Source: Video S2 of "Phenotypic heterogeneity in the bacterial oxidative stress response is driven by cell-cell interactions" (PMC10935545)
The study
The authors grow E. coli in a "mother machine" microfluidic chip, with narrow one-cell-wide growth trenches that open at one end onto a channel of flowing medium, and follow single cells exposed to hydrogen peroxide (H2O2).

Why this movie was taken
It films cells lacking oxyR, the gene for the transcription factor that senses H2O2 and switches on scavenging enzymes, for comparison with wild type. Medium with 100 µM H2O2 is applied from time 0; negative times are before treatment. Red is constitutive mKate2, filling the cytoplasm and showing cell outlines. It is overlaid with the YFP channel, where MutL-mYPet forms foci at DNA mismatches. Each vertical row of cells is one trench. The open and closed ends are not labelled. Single field; images every 3 min, printed clock from -90 to 606 min. Scale bar 10 µm. The file shows no video number; it was matched from file order, colours and clock.

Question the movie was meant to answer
How do growth, division and cell appearance in ΔoxyR cells compare before and during H2O2 treatment?

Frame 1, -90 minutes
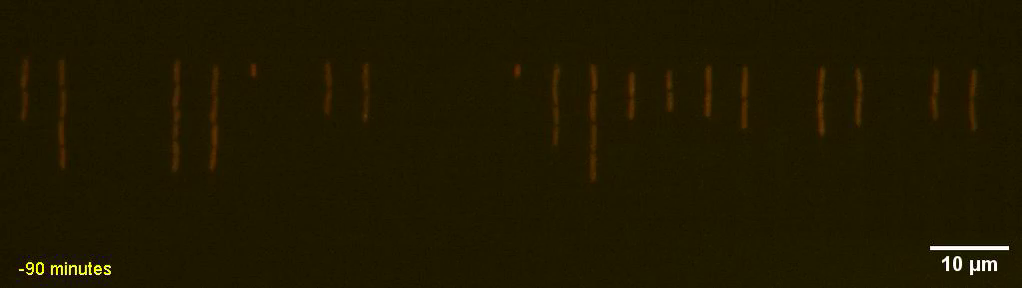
These E. coli grow in single file, each trench holding a small lineage fed by medium diffusing in from its open end. As cells elongate and divide, their descendants push one another toward the channel. The rows line up at one end and stop at different distances at the other, so the aligned end is probably the closed one.

In wild type, H2O2 crosses the envelope and oxidises OxyR, which induces scavengers such as catalase KatG and the peroxidase Ahp. Without OxyR, these cells should keep basal scavenging but lack that induction, leaving iron-sulphur enzymes and, through Fenton chemistry, DNA more exposed. The experiment asks whether they can still grow and divide at 100 µM, and whether neighbours that remove peroxide matter, since deeper cells might be shielded by those nearer the channel.

Ninety minutes before treatment, the cells are short rods of roughly 2–4 µm, separated by dark gaps in cytoplasmic mKate2 at poles or septa, with no filaments evident. This fits regular division, though one frame cannot show growth. Occupancy is uneven: some trenches hold a chain of about 15 µm, others only a few cells, and two just one small cell or remnant of about 1.5 µm. One compact MutL-mYPet spot stands out at the outer end of a short chain, possibly a mismatch from an ordinary replication error; a single frame cannot show whether it lasts.

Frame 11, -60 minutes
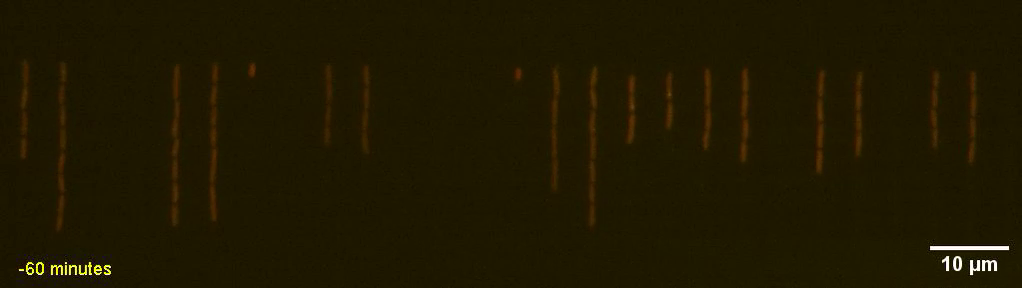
The ΔoxyR cells are growing steadily without added peroxide, so basal scavenging appears sufficient to deal with what their own metabolism makes. Most lineages lengthen about 1.5-fold in 30 minutes, implying a doubling time near 50 minutes. New gaps in mKate2 appear as the rows extend and cells stay short, so division keeps pace with elongation. Every row extends away from its aligned end, strengthening the case that this end is closed. The longest lineage advances furthest, then its outer end pulls back slightly, probably because the channel flow took its outermost cell.

The two solitary small bodies have not grown; they keep mKate2 but are probably dormant or dead. From about -69 minutes, MutL-mYPet brightens into spots in two neighbouring short lineages, and they are still there now. They are probably mismatches from replication errors, which arise without treatment, and those cells still elongate, perhaps a little more slowly than most.

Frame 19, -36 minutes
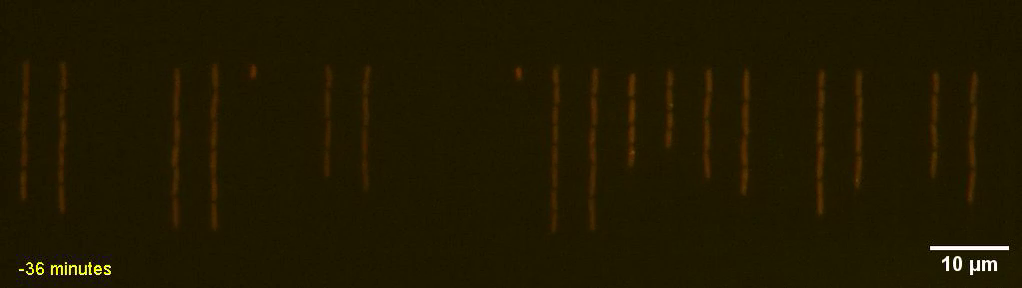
The ΔoxyR lineages are still growing exponentially, and the longest have reached a steady state in which growth is balanced by loss. Chains with free room ahead lengthen about 1.3- to 1.4-fold in 24 minutes, again a doubling time near 50 minutes. Fresh gaps in mKate2 keep cells short, so septation keeps up. The longest lineages repeatedly advance to about 20 µm and then shorten abruptly by a cell length or so, probably as flow at the trench mouth removes the outermost cell. Constant length there means turnover, not arrest.

MutL-mYPet spots persist in the two neighbouring short lineages, some now in the outermost cell of one chain, and a fainter one appears near the outer end of another row. The two lineages lengthened about as much as the rest, which weakens my earlier suggestion that they grow more slowly. Occasional mismatches are evidently compatible with growth. The solitary bodies remain inert.

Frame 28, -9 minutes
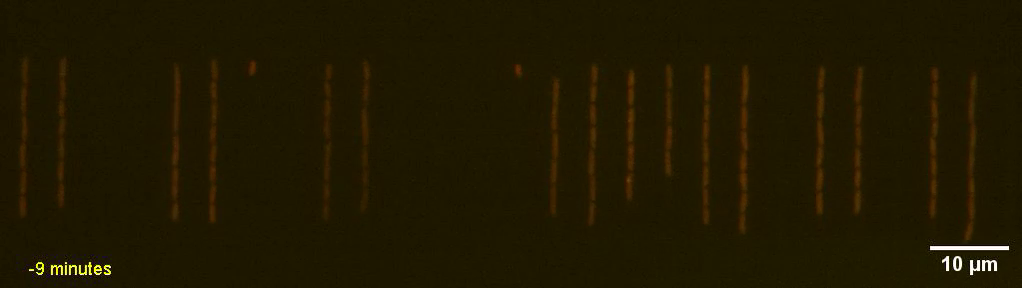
The ΔoxyR cells remain in balanced growth, and with nine minutes left before H2O2, this is the baseline for judging damage. Chains that still had room lengthen about 1.3- to 1.5-fold in 27 minutes, keeping the doubling time near 50 minutes. Cells stay short as new mKate2 gaps appear, so septation keeps pace. Most lineages now reach 17–20 µm and are probably entering the growth-and-loss regime. Several have shed outer cells and regrown, so some end near their starting length despite growing throughout.

Two chains, one at -21 minutes and one at -9, slip about 2 µm off the presumed closed end in the same frame in which they lose outer cells. The first is back against the closed end three minutes later. This is displacement, not growth: departing cells probably tug the chain outward, so even the deepest cells can be pulled by the flow at the mouth.

MutL-mYPet spots persist in the short lineage that had the brightest one, which still lengthens about 1.4-fold. The faint spot in another row has gone, consistent with repair, although it was near the noise. The solitary bodies remain inert.

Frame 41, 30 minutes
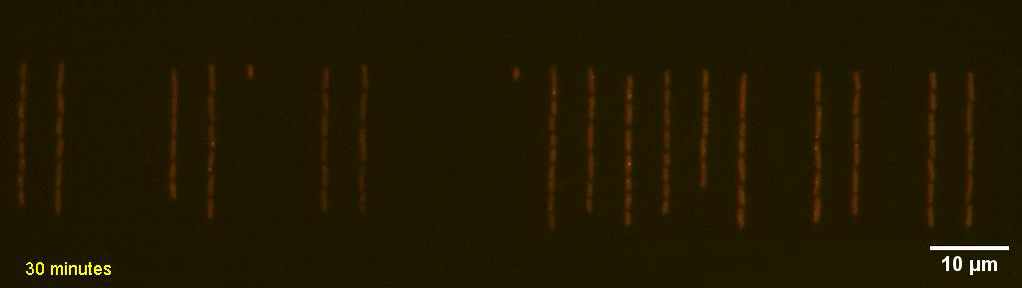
Peroxide slows the ΔoxyR cells almost at once, without visibly lysing them. The doubling time, near 50 minutes beforehand, lengthens to 100–150 minutes in the first nine minutes, and by 24–30 minutes the growth rate is below a tenth of baseline. The shortest row at -9 minutes, which loses no cells, lengthens about 1.2-fold to 3 minutes but only 1.1-fold over the next 27. Most rows shed outer cells between 3 and 30 minutes and barely refill. Wild type also slows immediately at this dose but later recovers [PMC9827559].

Septation continues briefly: mKate2 gaps increase to about 24 minutes and mean cell length falls from about 3.3 to 3.0 µm, consistent with division rounds already under way finishing. Without OxyR induction, peroxide probably outpaces basal scavenging and inactivates iron-dependent enzymes. Slowing is graded: between 6 and 30 minutes the inner cells elongate about 8%, those toward the mouth about 3%. Later exposure or modest scavenging by outer neighbours could explain this.

MutL-mYPet spots rise from one or two per frame to about a dozen by 18–30 minutes, spread over many lineages, as if oxidised bases mispair during the remaining replication. Meanwhile mKate2 brightens by about 12%, so fluorescent protein still accumulates as growth ceases to dilute it.

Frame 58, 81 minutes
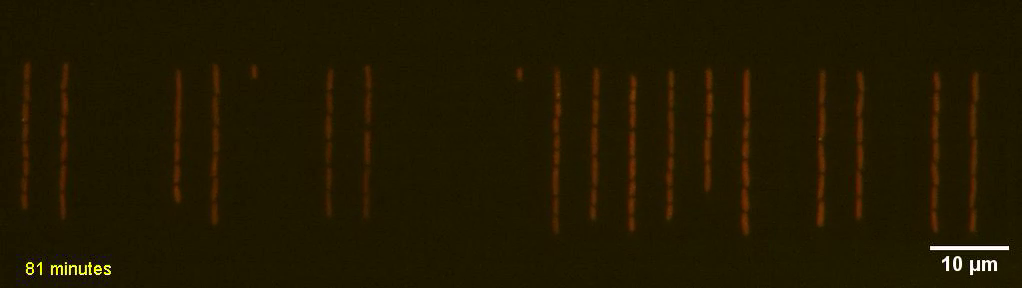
The ΔoxyR cells have now almost stopped growing, so the slowdown has deepened into near-arrest. The shortest row, one that shed its outer cells at about 24 minutes and so lies well clear of the trench mouth, gains only about 3% in 51 minutes, when baseline growth would have doubled it. The others gain 1–7% and none visibly loses cells, so constant length now means stasis rather than turnover. Most mKate2 gaps keep their positions, so division has largely stopped too, and cells neither filament nor visibly lyse. Deep cells, which at first slowed less, are now nearly as still as those near the mouth.

Without OxyR-induced scavenging, peroxide probably keeps iron-dependent enzymes inactivated. Biosynthesis is not wholly silent, however: mKate2 brightens another 18% or so while the inert solitary bodies dim. With no growth to dilute it, residual synthesis or maturation of mKate2 made earlier could account for this.

MutL-mYPet spots peaked at 18–30 minutes and dwindle to about four per frame, although individual ones last tens of minutes and a few are still present at 81. Stalled replication probably makes fewer new mismatches while old ones are repaired. Diffuse mYPet falls only about 6%, so lost sensitivity alone is unlikely to hide foci.

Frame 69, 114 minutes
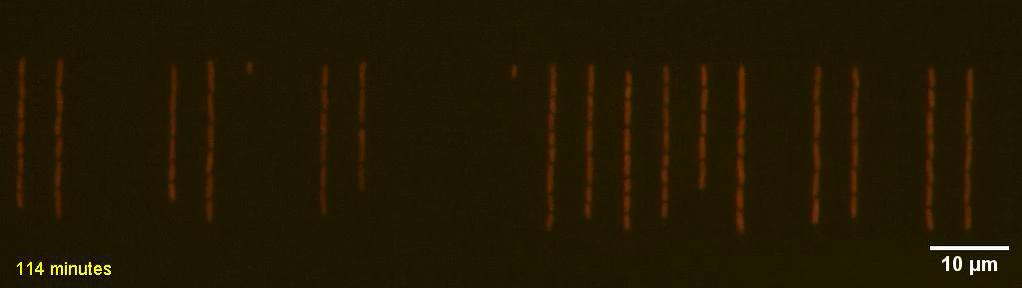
The ΔoxyR cells have now settled into essentially complete growth arrest. The shortest row, which still has free space ahead, stays near 15.5 µm over 33 minutes, enough at the baseline rate to lengthen it by more than half. Most mKate2 gaps keep their positions, so division is also nearly silent, and cells deep in the trenches remain as stalled as those near the mouth.

One row loses about 3 µm from its outer end between 108 and 111 minutes, roughly one cell. Its remaining cells stay in place and keep mKate2, and no fluorescent remnant is left, so the outermost cell was probably swept out. Lysis cannot be excluded at this frame spacing, but arrested lineages cannot replace such losses.

The few MutL-mYPet spots still visible near the start fade by about 100 minutes and almost none remains at 114. Diffuse mYPet is only slightly weaker than at the peak of spots, so this probably reflects real loss of mismatch sites, as expected if replication has nearly stopped and older mismatches are repaired. Retained, still slightly rising mKate2 argues against mass lysis, without showing that these cells can recover.

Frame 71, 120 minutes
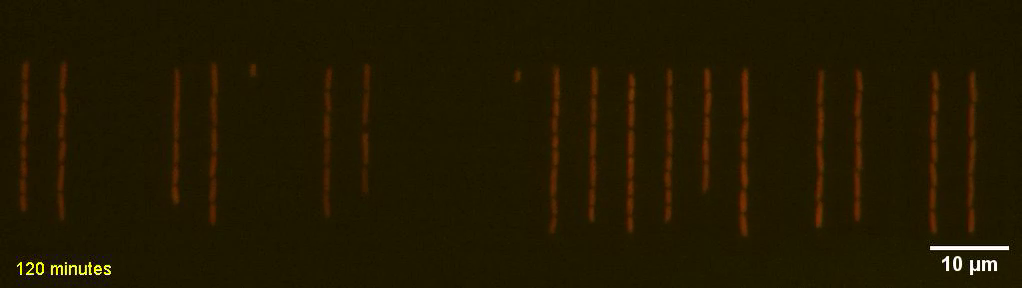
The ΔoxyR lineages stay arrested two hours into peroxide, with no sign of recovery. At the pre-treatment rate, six minutes would lengthen the two shortest rows by about 1.3 µm, but they stay near 15.4 and 16.2 µm despite having free space ahead. mKate2 gaps keep their spacing and no new septum is convincing. No row visibly loses cells, so the earlier loss of an outer cell has not spread. All rows and the inert solitary bodies shift together, which is stage drift rather than cells sliding in their trenches.

Basal scavenging has evidently not cleared enough peroxide for growth to resume, probably because flow keeps replenishing it. Cells at both ends of the trenches remain stalled, so whatever let deeper cells slow a little later has not protected them in the end. mKate2 is retained and no clear MutL-mYPet focus appears, which fits little ongoing replication. Six minutes is too short to distinguish reversible arrest from death.

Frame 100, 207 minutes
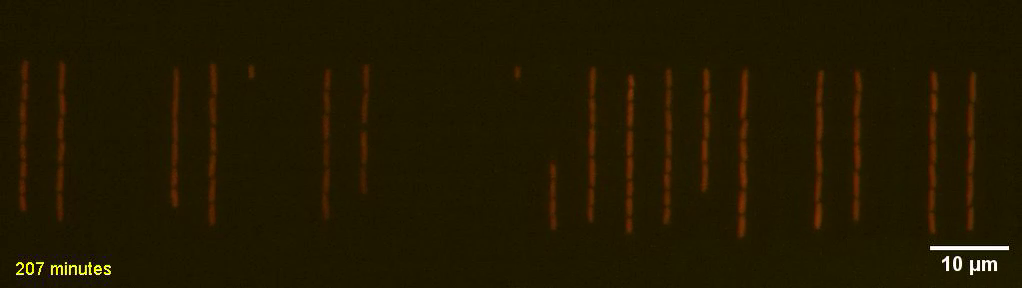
Most ΔoxyR lineages remain arrested, but one now loses cells by what looks like envelope failure, so peroxide is probably lethal for some. In that row, about 8 µm of mouth-side cells disappear between 129 and 135 minutes. The outermost leave nothing and were probably swept away, but the cell behind them leaves faint fragments in place. Then, between 156 and 159 minutes, the innermost cell, about 4 µm long, loses nearly all its mKate2 in one three-minute step, leaving only a ghost, while the four cells ahead stay bright. Flow cannot readily remove a cell from behind others, so its cytoplasm has probably leaked out through lysis or sudden permeabilisation. Oxidative damage is the likely cause, although these frames do not identify the lesion.

The surviving segment, about 8 µm long, creeps about 2 µm outward between 192 and 204 minutes, then jumps about 4.5 µm toward the mouth by 207 as the fragments ahead of it vanish. It does not lengthen, so it is displaced rather than growing. The innermost cell failing while middle ones persist shows that depth alone does not decide which cells fail.

Elsewhere rows change by a few percent at most and mKate2 gaps stay fixed. mKate2 still rises by about 7% while the inert bodies dim, so some fluorescent protein may still be made or maturing. No convincing MutL-mYPet foci appear, and there is still no recovery.

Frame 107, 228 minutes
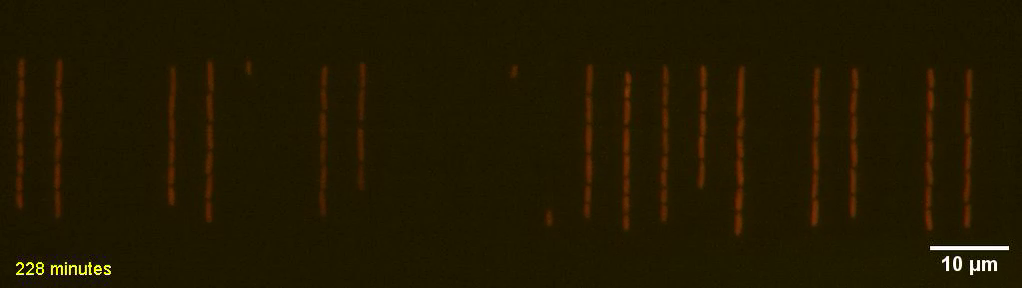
The failing lineage has now lost almost all its cells, mainly because they were probably swept out rather than because more of them lysed. Of the displaced segment, about 8 µm long at 207 minutes, only one cell of roughly 2 µm remains near the trench mouth by 210, and it stays there to 228 without growing. All four cells of the segment were about 2 µm long and similarly bright, so its size does not tell which one this is. If it was the innermost, the whole group slid outward and the flow took those ahead of it. If it was the outermost, the three behind it would have had to lyse within three minutes. The preceding slide, and the absence of ghosts like those left by the cells that failed earlier, favour removal. This lineage has no growth to refill the trench.

Elsewhere the ΔoxyR cells remain arrested: row lengths and nearly all mKate2 gaps are unchanged, and no other row loses cells, so the collapse is still confined to one trench. A faint mYPet concentration near the inner end of a nearby row recurs across frames, but is too diffuse to call a mismatch focus.

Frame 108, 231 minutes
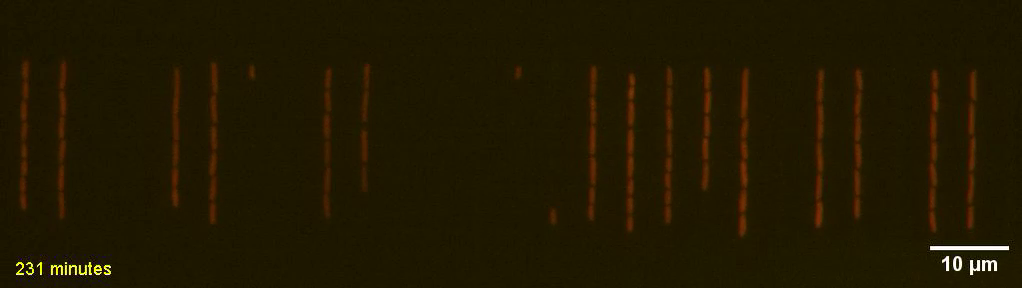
The ΔoxyR lineages stay arrested, with no detectable growth, division or cell loss in these three minutes. At the pre-treatment rate the two shortest rows would gain about 0.6 µm, but they remain near 15.3 and 16 µm despite having free space ahead, and the mKate2 gaps keep their spacing along each chain. Every row and the inert solitary bodies shift together by about half a micrometre, so this is stage drift rather than cells sliding in their trenches.

The single cell left near the mouth of the collapsed lineage also stays put and keeps its mKate2. Its cytoplasm therefore still seems enclosed, though that does not show it is viable. No other row fades or breaks up, so the failure remains confined to that trench, and no distinct MutL-mYPet focus appears. Peroxide is probably still holding metabolism down, but three minutes cannot separate dormancy from death.

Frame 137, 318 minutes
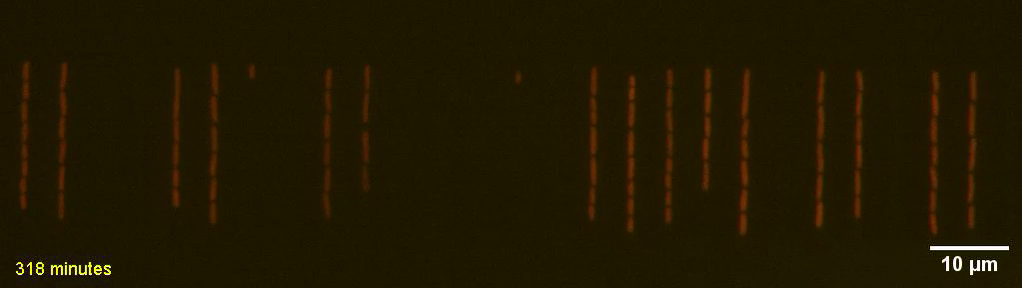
The ΔoxyR lineages remain arrested more than five hours into peroxide, and the failing lineage is now gone. Its last cell, near the trench mouth, disappears between 231 and 234 minutes without a visible remnant. The channel flow probably swept it out, since that cell sat at the exit, though lysis cannot be excluded. The trench stays empty because no cell remained to repopulate it.

Elsewhere, 87 minutes would have allowed about a 3.3-fold increase at the pre-treatment rate, yet the two shortest rows stay near 15 and 16 µm with free space ahead. mKate2 gaps keep their order, so neither elongation nor division has resumed, at any depth. If anything, the chains shorten by just under 1% and the gaps deepen slightly, as if the cytoplasm were very slowly shrinking. mKate2, which had risen by nearly half since treatment began, has now levelled off, so net accumulation has ended. Synthesis is probably low by now, although bleaching could offset a little production.

No other row breaks up and no clear MutL-mYPet focus appears. Lethal collapse therefore remains an exception, but persistent mKate2 still does not establish viability.

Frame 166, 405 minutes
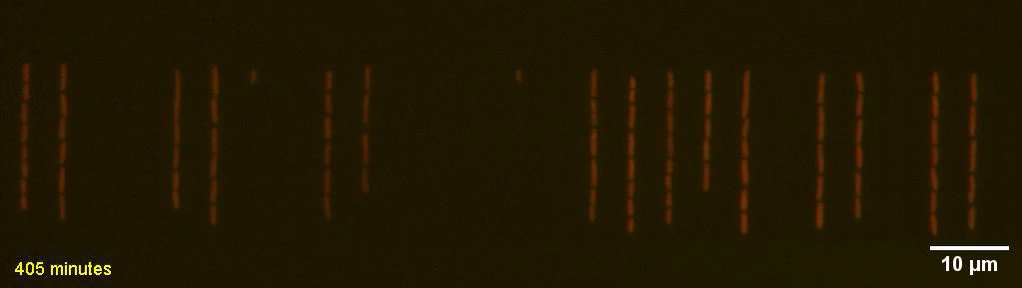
The ΔoxyR lineages remain fully arrested, and the surviving trenches lose no cells. The 87 minutes allow about 1.7 baseline doublings, yet the two shortest chains stay near 15 and 16 µm with free space ahead. The same mKate2 gaps can be followed through the interval in each chain, so cells neither elongate nor divide, whether near the mouth or deep in the trench. The chains have instead shortened by about 1.5% since 207 minutes, with slightly deeper gaps between cells. A slow retraction of the cytoplasm, perhaps as turgor falls, would fit, but the movie does not measure turgor.

mKate2 in the chains changes by only about 1%, while the inert solitary bodies lose about 8%. Bleaching alone would be expected to dim both, so the chains may still replace a little mKate2, unless the isolated bodies bleach or leak faster. Lysis would empty individual cells abruptly, and none does so.

No distinct MutL-mYPet focus appears. Cells that survived the early period are physically stable under continued peroxide, but intact cytoplasm here could belong to dormant cells or to dead ones that have not lysed.

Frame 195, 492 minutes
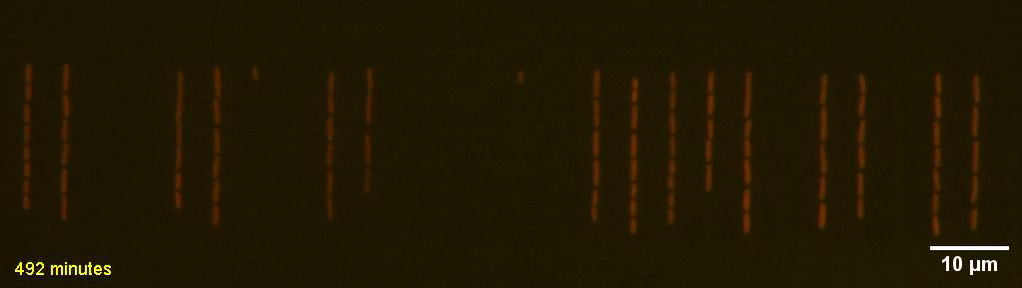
The ΔoxyR lineages show no late recovery more than eight hours into peroxide: growth, division and cell loss are all undetectable. Another 87 minutes leave the two shortest chains near 15 and 15.7 µm with free space ahead, and the same mKate2 gaps persist along each chain, from the deepest cells to those at the mouth. The slow contraction continues, reaching about 2% since 207 minutes. No cell escapes arrest to found a growing lineage, as might be expected if a few cells had cleared their peroxide or acquired a more resistant state.

The cells also do not filament. DNA damage that blocks only division leaves E. coli elongating, so the arrest probably reflects a broader metabolic block, although death would look the same.

mKate2 now declines slightly, by about 4% in the chains and a similar amount in the inert bodies, so bleaching probably outpaces any remaining production. No cell empties abruptly and no distinct MutL-mYPet focus appears, so the envelopes still seem to hold, but viability remains untested while peroxide is present.

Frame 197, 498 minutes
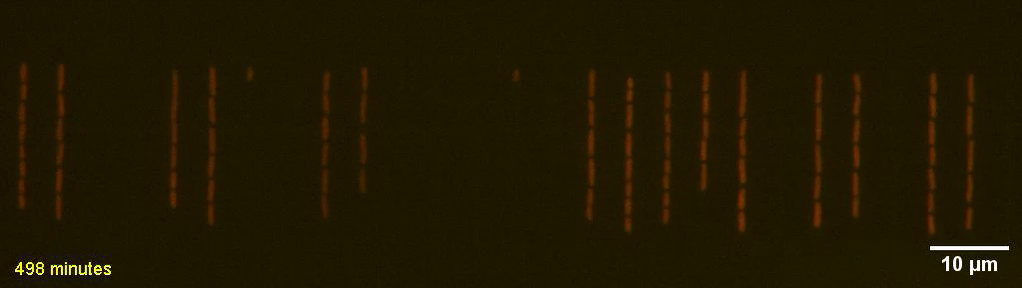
The ΔoxyR lineages remain arrested, with no detectable growth, division or cell loss over these six minutes. At the pre-treatment rate the two shortest chains would each gain about 1.3 µm, roughly ten times less than their length but enough to see, yet they stay near 15 and 15.7 µm with free space ahead. The mKate2 gaps keep their order and spacing in the chains. A few look sharper or fainter from one frame to the next without the cells on either side separating, so these are not new septa. All chains and the inert solitary bodies shift together by about half a micrometre, which is stage drift.

No cell empties of mKate2 and no distinct MutL-mYPet focus appears. Intact cytoplasm with no visible growth probably still reflects a broad metabolic block under replenished peroxide, but this short interval adds no evidence to separate dormancy from death.

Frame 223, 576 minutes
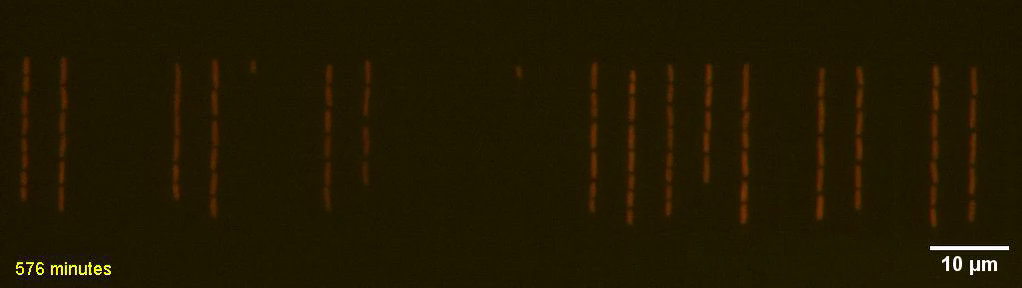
The ΔoxyR lineages remain arrested more than nine hours into peroxide. These 78 minutes would allow almost a threefold increase at the pre-treatment rate, yet the two shortest chains stay near 15 and 15.7 µm with free space ahead, and the mKate2 gaps can be followed in order along the chains without convincing new septa. No cells are lost from the mouth, and none inside a chain empties abruptly. Every surviving chain is now slightly shorter than at 207 minutes, by about 3% on average, and the gaps between cells are deeper, so the cytoplasm is slowly shrinking rather than growing.

mKate2 falls a further 2% or so in the chains and about 6% in the inert solitary bodies, so the dimming is probably bleaching rather than leakage from particular cells. Distinct MutL-mYPet foci are still absent.

In wild type under constant 100 µM H2O2, more than 90% of cells survive and surviving cells regain their growth rate after a lag, whereas ΔoxyR cells fail to adapt [PMC9827559]. The lack of any rebound here fits basal scavenging never catching up with the peroxide supplied by flow. Whether the intact cells could recover once peroxide is removed remains untested.

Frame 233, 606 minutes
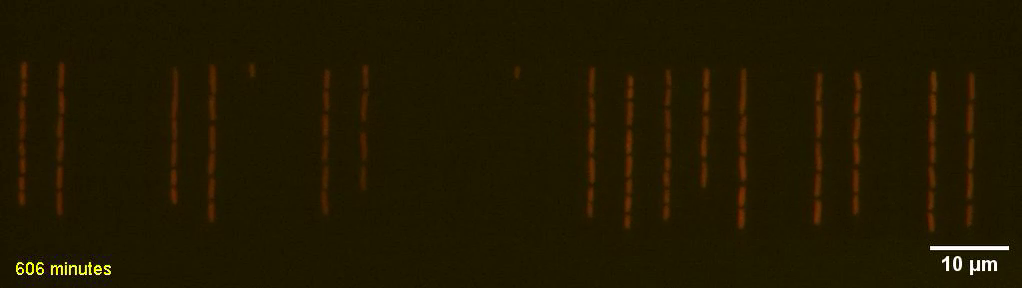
The ΔoxyR lineages end the movie still arrested, ten hours into peroxide. At the pre-treatment rate, these 30 minutes would lengthen the two shortest chains about 1.5-fold, yet they stay near 15 and 15.7 µm with free space ahead. Their mKate2 gaps keep the same order, and no cell empties or leaves a trench. mKate2 drifts down by only about 2%, and no distinct MutL-mYPet focus appears.

Overall, the cells went from balanced growth, doubling in about 50 minutes, to a marked slowdown within the first few minutes of peroxide and near-arrest by about 30. They then contracted by about 3% from 207 minutes onward. They did not filament or recover, and one lineage was lost. Basal scavenging therefore supports growth without added H2O2 but not at 100 µM, probably because peroxide keeps iron-dependent metabolism disabled. Deeper cells slowed slightly less at first but stalled all the same, so any shielding among these mutants was brief and insufficient; whether OxyR-competent neighbours would protect them is not tested here. Only removing peroxide could separate dormancy from death.

